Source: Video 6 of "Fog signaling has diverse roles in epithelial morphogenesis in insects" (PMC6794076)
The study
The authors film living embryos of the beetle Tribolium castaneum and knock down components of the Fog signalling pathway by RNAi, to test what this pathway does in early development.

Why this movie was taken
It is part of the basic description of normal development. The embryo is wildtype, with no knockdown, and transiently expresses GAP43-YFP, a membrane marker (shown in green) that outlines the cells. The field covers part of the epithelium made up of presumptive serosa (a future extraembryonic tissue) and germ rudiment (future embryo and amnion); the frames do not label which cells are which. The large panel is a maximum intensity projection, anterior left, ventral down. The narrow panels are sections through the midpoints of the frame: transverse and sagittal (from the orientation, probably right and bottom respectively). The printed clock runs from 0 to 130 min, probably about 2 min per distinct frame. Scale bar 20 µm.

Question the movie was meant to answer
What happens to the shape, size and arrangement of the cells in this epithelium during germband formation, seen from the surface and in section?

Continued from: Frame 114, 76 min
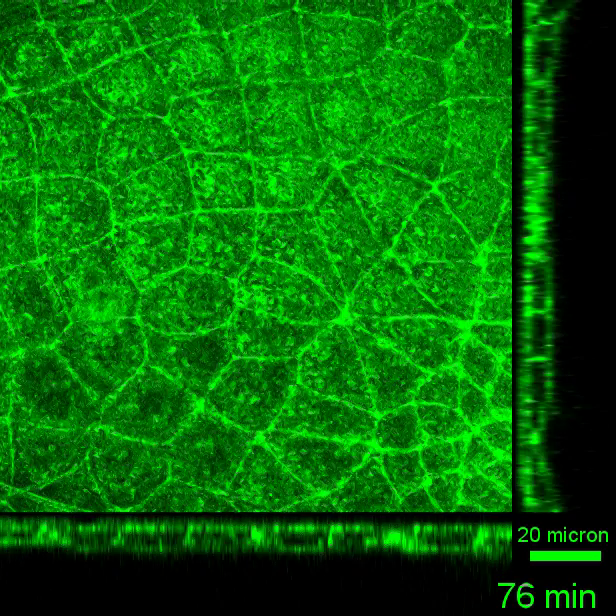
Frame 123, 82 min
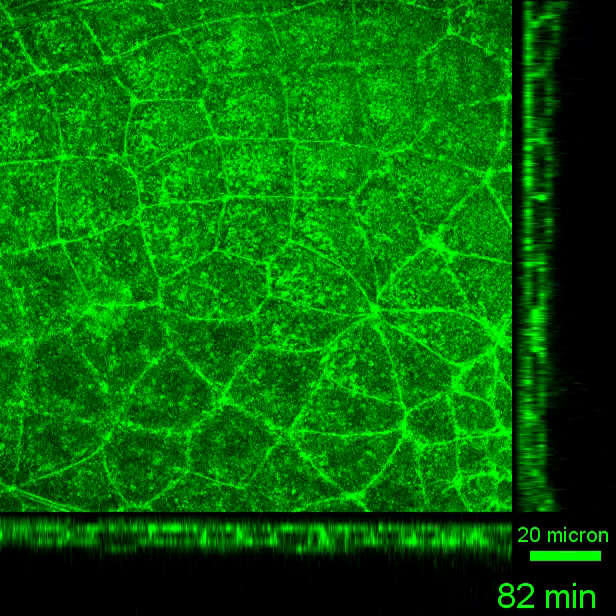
The large-cell epithelium is pulled taut as it slides tailward, and the rosette holds instead of resolving. An oval cell anterior to it becomes straight-sided and widens from about 27 to 30 µm, as expected if its borders come under tension. Around the rosette, long GAP43-YFP-outlined borders still radiate from one vertex with no new contact, so neighbour exchange remains incomplete. Just dorsal-posterior, borders crowd into a second bright vertex, which may be another stalled rearrangement.

Cells near this second vertex travel about 12 µm, the rosette and nearby border cells 8–9 µm and some anterior cells 5–6 µm, so lengthwise stretching continues. Many cells also shift 3–5 µm dorsally, reversing the earlier ventral drift; the cause is unclear.

The small border cell beside the stretched large cells becomes broader and more angular instead of dividing or ingressing. No new cleavage is visible, and the single layer is at most marginally thinner.

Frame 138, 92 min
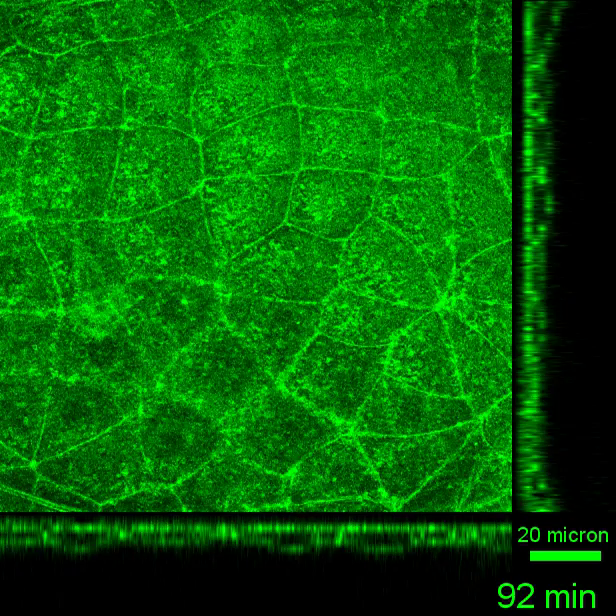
The large cells, probably presumptive serosa, now spread by stretching as the sheet slides tailward, quickly between 84 and 90 min. The rosette and its neighbours travel about 20 µm in 10 min, anterior-ventral cells only about 6–8 µm. The strain appears in many cells: dorsal ones widen by 3–4 µm to roughly 23–27 µm. Near the small-cell field, one GAP43-YFP border lengthens from about 32 to 38 µm and an adjacent one from about 26 to 35 µm. With no clear division, shape change rather than cell addition seems to enlarge the surface each cell covers.

The rosette persists without an obvious new contact, although its vertex is now broader and fuzzier; it may be loosening. Most small border cells leave the field posteriorly rather than visibly ingressing. Dorsal and anterior cells also drift about 5–10 µm dorsally. The single layer is about 7 µm high, close to half its height at 0 min, as expected if cells keep their volume while their surfaces spread.

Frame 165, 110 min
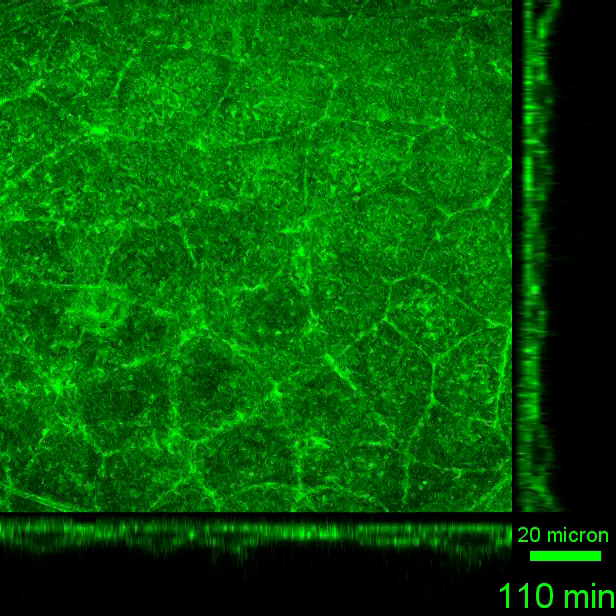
The flow of large cells, probably presumptive serosa, now curves: dorsal cells keep sliding tailward, anterior and central cells also drift dorsally, and cells near the posterior edge hold their level or begin to edge ventrally. The sheet therefore begins to turn about its centre, and lengthwise stretching weakens. Between 92 and 100 min many dorsal cells travel roughly 15–20 µm tailward, while one anterior-ventral vertex barely advances; by 110 min that vertex has moved roughly 20 µm dorsally. No cleavage is visible, so cell shape and arrangement must accommodate the movement.

The bright rosette persists to 100 min at the posterior edge; by 104 min thin borders meet there without the bright patch. It may have loosened, but its tailward side is out of view. Ventral to it, long borders converged on another bright vertex; by 110 min the posterior cells meet mostly at three-way vertices. Neighbour exchange may have relaxed that tissue, though I cannot follow each junction through.

Many GAP43-YFP borders become faint and broken as the whole signal dims, perhaps from bleaching or because lateral membranes are now shallow; the section, about 7 µm high, changes little. A ring-shaped patch stays still as cells pass, so it is probably not an ingressing cell.

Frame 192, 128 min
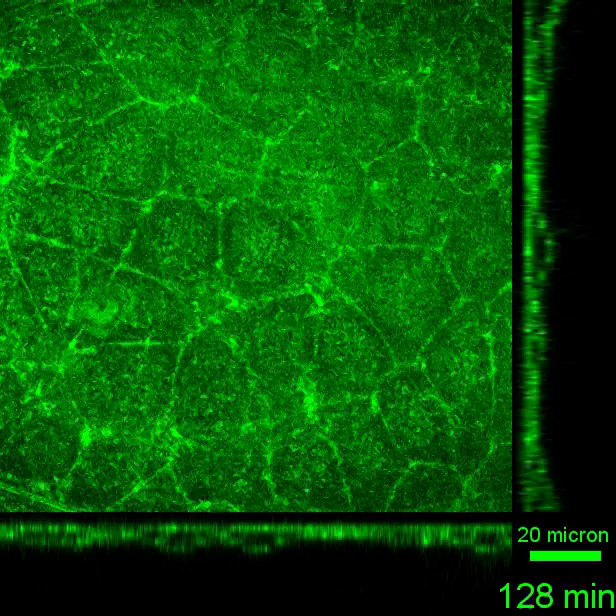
The large cells, probably presumptive serosa, now follow a clearly turning path: posterior and posterior-ventral cells move ventrally, the centre moves little overall, and anterior-dorsal cells keep edging tailward and, until about 124 min, dorsally. One posterior-ventral patch travels about 23 µm ventrally, mostly before 124 min. These opposite drifts happen at the same time on the two sides of the field, so the flow turns in place rather than the whole sheet reversing. The ring-shaped patch and the anterior-ventral line stay put, so tissue is moving beneath the egg covering rather than the egg rolling. In *Tribolium* the serosa is known to close ventrally over the embryo [PMC7645651]; the ventral limb of this flow may belong to that spreading.

Neighbour exchange gains support. In the anterior-dorsal sheet, a star-like vertex at 122 min opens by 128 min into a chain of short GAP43-YFP borders about 15 µm long, as expected when a rosette resolves, although the new contacts are not all traceable.

Some borders look clearer again, so their earlier faintness need not mean lost lateral membrane. I see no cleavage or ingression. The layer remains about 6–7 µm high.

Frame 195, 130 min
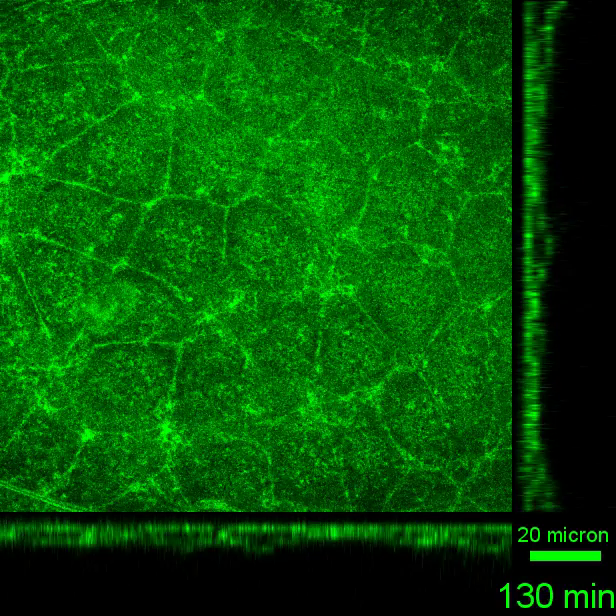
The flow almost pauses in this last interval, leaving a sheet of broad, flat cells, probably presumptive serosa. Most vertices move less than 2 µm, so the turning movement has largely stopped, at least for now.

The anterior-dorsal chain of borders lengthens from about 15 to 18 µm, and a GAP43-YFP border now runs clearly ventrally from its middle. Both fit a rosette resolving into new contacts, although that border was already faintly present. Farther ventral, long borders meet at a clear three-way vertex. Some arcs seen at 128 min vanish although nearby vertices barely move, so they are weak evidence for junction loss. The fine apical texture also changes abruptly here, which probably reflects image rendering and not the membrane.

No cleavage or ingression is visible. Many cells remain 20–30 µm wide in a single layer about 6–7 µm high, roughly half the height at 0 min. Cells followed early in the movie spread and thinned themselves; the rest of the contrast with the start comes from large cells replacing the small ones that left the field.

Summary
At 0 min the blastoderm is one fairly uniform, roughly cuboidal layer, about 13 µm wide and tall per cell. Posterior-ventral cells divide in a burst at 14–28 min, and border cells continue one by one until about 62 min, at nearly every time step from 28 to 50 min. Their daughters repack as small, closely spaced cells, while anterior and dorsal cells spread without visible cleavage. This fits the known absence of division in *Tribolium* serosa [PMC7645651], though no fate marker confirms it.

The anterior layer thins steadily as it spreads: about 13 µm tall at 0 min, 11 at 20, 9 at 42 and 6–7 by the end. Posterior small cells stay about 12–14 µm tall while in view, so a step forms between the two populations from about 20–24 min.

From 8 min the sheet slides beneath the egg covering, mostly tailward, in surges with stretching and shear. Large cells widen from about 13 to 20–30 µm, and borders converge into rosettes (36–100 min). Small cells mostly leave the field by 92 min. The flow then turns, anterior cells moving dorsally and posterior cells ventrally, and nearly pauses by 130 min.

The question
The movie answers it partly. An almost uniform epithelium becomes two cell populations. Presumptive serosal cells broaden and flatten; up to about 42 min this is seen while anterior cells are still in view, and later flatness also reflects tissue replacement. This is the cuboidal-to-squamous change described for serosa in other work [PMC6047830]. Presumptive rudiment cells become small by dividing without growing clearly taller, so they look columnar mainly by narrowing (20–42 min). Arrangement shifts from regular polygons to long borders and rosettes (42, 76 min), and neighbour exchange is likely but not fully traced here. Fates are unmarked and late outlines are faint, so later rudiment folding or constriction remains unseen.

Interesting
1. Division begins posterior-ventrally and persists longest at the small-cell border, where compact round apices are mostly new daughters. A graded mitotic signal, or stretch promoting late mitoses, could explain this. The pattern is fairly certain, the cause speculative. Image nuclei with a serosal fate marker, then block mitosis and ask whether the size boundary and flow persist.

2. Large cells form rosettes near the border, one holding for about 30 min. Serosal spreading may require junction remodelling as well as stretching. Persistence is fairly certain, resolution here less so; in another wildtype movie of this study, tracked serosal cells do intercalate through a rosette. Track junctions in 3D with myosin and E-cadherin reporters, cut the radiating borders by laser to measure tension, and compare with Fog knockdown.

3. The flow surges (16–20, 84–90 min) and late on turns within the field, with opposite dorsal-ventral drifts on its two sides. Forces outside the field, such as rudiment contraction or serosal closure, may pull in turn. Movement is certain, its source a guess. Whole-embryo light-sheet tracking with local ablation could locate the driver and separate it from flow over a curved surface.

